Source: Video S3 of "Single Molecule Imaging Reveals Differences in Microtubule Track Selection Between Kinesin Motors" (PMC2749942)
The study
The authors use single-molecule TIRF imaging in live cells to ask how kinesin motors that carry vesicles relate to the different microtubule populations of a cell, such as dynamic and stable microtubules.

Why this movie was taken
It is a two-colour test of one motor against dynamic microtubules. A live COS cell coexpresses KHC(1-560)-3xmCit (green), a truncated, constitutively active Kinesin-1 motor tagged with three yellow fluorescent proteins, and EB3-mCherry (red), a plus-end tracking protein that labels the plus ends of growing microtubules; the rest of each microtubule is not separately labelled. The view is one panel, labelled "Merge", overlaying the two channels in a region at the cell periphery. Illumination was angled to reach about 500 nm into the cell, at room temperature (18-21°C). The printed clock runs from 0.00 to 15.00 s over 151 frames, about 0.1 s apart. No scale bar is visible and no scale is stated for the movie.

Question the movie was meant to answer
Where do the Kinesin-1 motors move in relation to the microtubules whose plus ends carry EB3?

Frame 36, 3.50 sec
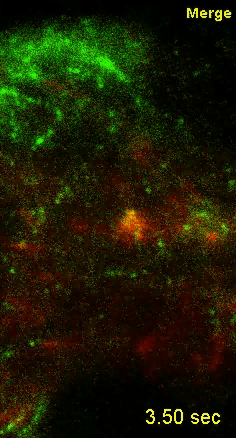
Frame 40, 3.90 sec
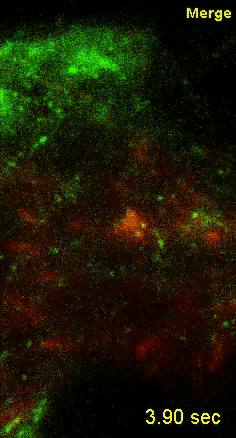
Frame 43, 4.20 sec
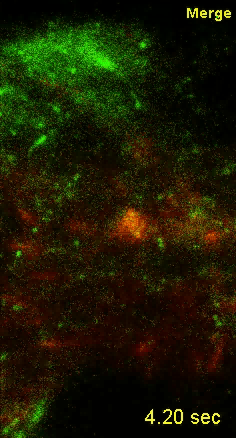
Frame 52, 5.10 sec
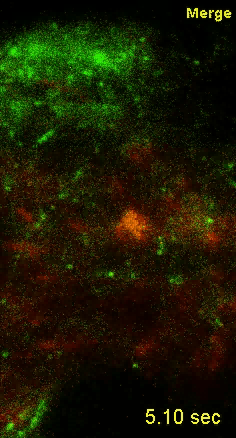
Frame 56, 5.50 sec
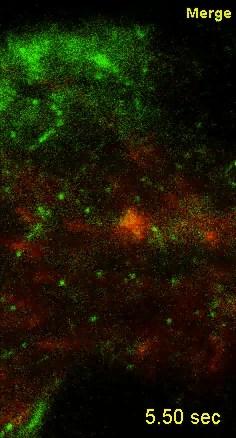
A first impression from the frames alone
Motors build a dense, lasting queue just upstream of a sharp bend. Seen: two beads on the lower arm at 3.40 s become one bright streak with a blunt front and thin tail by 4.20-4.70 s. A similar streak fills the same segment at 5.10-5.50, 6.80 and 12.80-15.00 s. The bend beyond it is usually much emptier, and motors are bright again at the far end of the straight stretch. A freely walking motor should clear this segment in about a second. Inference: with the walking direction in the notes (arm to bend to cluster), this looks like a traffic jam behind a local obstacle, with slow release past the bend. The obstacle could be strained or damaged lattice, a crossing microtubule, a bound MAP or an anchor. A lattice segment with higher motor affinity and fast exchange would look similar.

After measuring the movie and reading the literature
Motors bunch before a bend; jam not shown
On one bent microtubule in one cell, a bright stretch of kinesin motors before a bend is real, but its pausing and speed fall within the range seen along two straighter tracks of the same cell, so a traffic jam at the bend is not shown.

Constitutively active Kinesin-1 walks toward microtubule plus ends. In this cell one hook-shaped track leads into a motor-rich lobe, and kymographs show motors moving up the lower arm, and others moving the same way round and past the bend. The first reader saw a lasting streak on the lower arm and read it as a jam before the bend.

The streak is real on this one track. About 1.6 um carries twice the signal of the gap just beyond it for most of 15 s, fading around frames 91-108. It started before frame 35.

The jam is not shown. A jam should have a stationary front and a tail growing backwards. The brightest point instead shifts by about 1 um, and the upstream edge is sharper in 17 of 25 time blocks. Four separate pauses of 1.3-2.2 s lie in the stretch, at different places; five more lie beyond the bend; none of the nine lies in the gap or the bend. Two motors tracked into the stretch moved at 0.72 and 0.80 px/frame, within the movie-wide range.

The controls are what weigh most. Measured in equal windows, the bend-free diagonal track in the same cell has a cluster of 5 of 13 pauses (72 frames), against 4 of 9 (70 frames) here. The stretch's near-stopped share of 0.53 is matched by control windows of 0.54 and 0.58, and its mean speed of 0.28 px/frame lies inside their range. Uneven brightness is no smaller on the straighter tracks (1.77 and 1.88 against 1.55).

Several results go against a purely ordinary reading. Pausing on the hook is concentrated in the stretch (0.53 against 0.19-0.33 elsewhere), and cross-correlation gives a somewhat slower stretch. The long control track has few pauses. No kymograph track resolves the late streak (frames 131-151), and none of six followed a motor beyond arc 56, so release is nearly untested. Some curved tracks elsewhere do show more signal at higher curvature. A local pausing stretch therefore stays possible, at about 15%, and a jam at about 10%.

Why the motors stop is untested: tubulin, MAPs, damage and height are not measured. The paper's Fig 2A shows the bright arm without comment in the passages read, and Figs 1, 3, S1 and S2 add no test. Short pauses and jams of kinesin-1 in vitro (PMC6139881), and pausing of a closely matching construct in neurons (PMC4791394), are published. What is left is the position of one bunch on one bent track.

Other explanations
1. Jam behind a local obstacle (~10%). For: signal halves beyond the stretch; late streak unresolved; release barely tracked. Against: moving peak, no stationary front or backward-growing tail, two motors entering at 0.72 and 0.80 px/frame, 0 of 9 pauses in gap or bend. A decisive test, sparse labelling of the same track, cannot be run here.
2. Local stretch with more pausing or landing through a PTM, MAP, crossing or damage (~15%). For: 4 of 9 hook pauses there. Against: pause sites spread over ~1 um, and the diagonal control shows equal clustering without a bend. That control's hot spot is near an apparent side branch, so crossings could matter on either track; untested.
3. Height in the illumination makes this stretch look brighter (~15% as main cause). For: little signal at arc <18 although motors come from there. Against: pauses are real vertical traces. Height not measurable here.
4. Sideways microtubule movement: 2-3 px drift late in the movie; the kymograph of a check used a +/-3 px maximum, so minor. Fig S2B shows such shifts.

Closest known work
Nearest opened: PMC6139881 (by keyword): model fitted to in vitro data; kinesin-1 pauses spontaneously and motors form short-lived jams behind inactive ones. Same: stop-and-go and short clusters. Differs: in vitro/model, no bend, mean pause 0.12 s against 1.3-2.2 s here (only pauses >=1 s counted).
PMC4791394 (by keyword): KIF5C(1-560)-3xmCit in neurons, pausing and non-motile motors scored. Same: pausing of a closely matching motor in cells. Differs: no spatial queue, no bend.
PMC5347089 (by keyword): single kinesin-1 at lattice defects dissociates early, no preferential pausing (1 of 61 motors paused at the site). Purified microtubules.
PMC10022682 (by keyword): review; multi-motor beads pause or unbind at defects.
PMC7305210, PMC13159159 (abstracts only): crowding impedes kinesin-1; kinesin-driven buckling damages microtubules in vitro.
Left as new: only the place of the bunching on one bent track in one cell, which is not shown to exceed control tracks.

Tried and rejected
Stricter kymograph tracker (20 tracks, script stopped on an empty bin) replaced by a lower threshold (33 tracks). My earlier wording of '2-4 s' stops is corrected to 1.3-2.2 s by a 2-px confinement test. Control path 'right' gave no consistent direction (9 tracks), not used. The long control has only 3 pauses >=1 s (2.1 per 100 px, against 6.5 on the hook and 8.3 on the diagonal), so by pause count it is smoother than the hook; its brightest window lies at the path end and may include neighbouring signal. Density-curvature correlations: about 0 on most tracks, but +0.61 (top arc), +0.52 and +0.35 (S2 hook and loop) and -0.47 (S1 bent): no consistent rule, though a curvature link on some tracks is not excluded. Red signal along the hook looks like green bleed-through (inference).

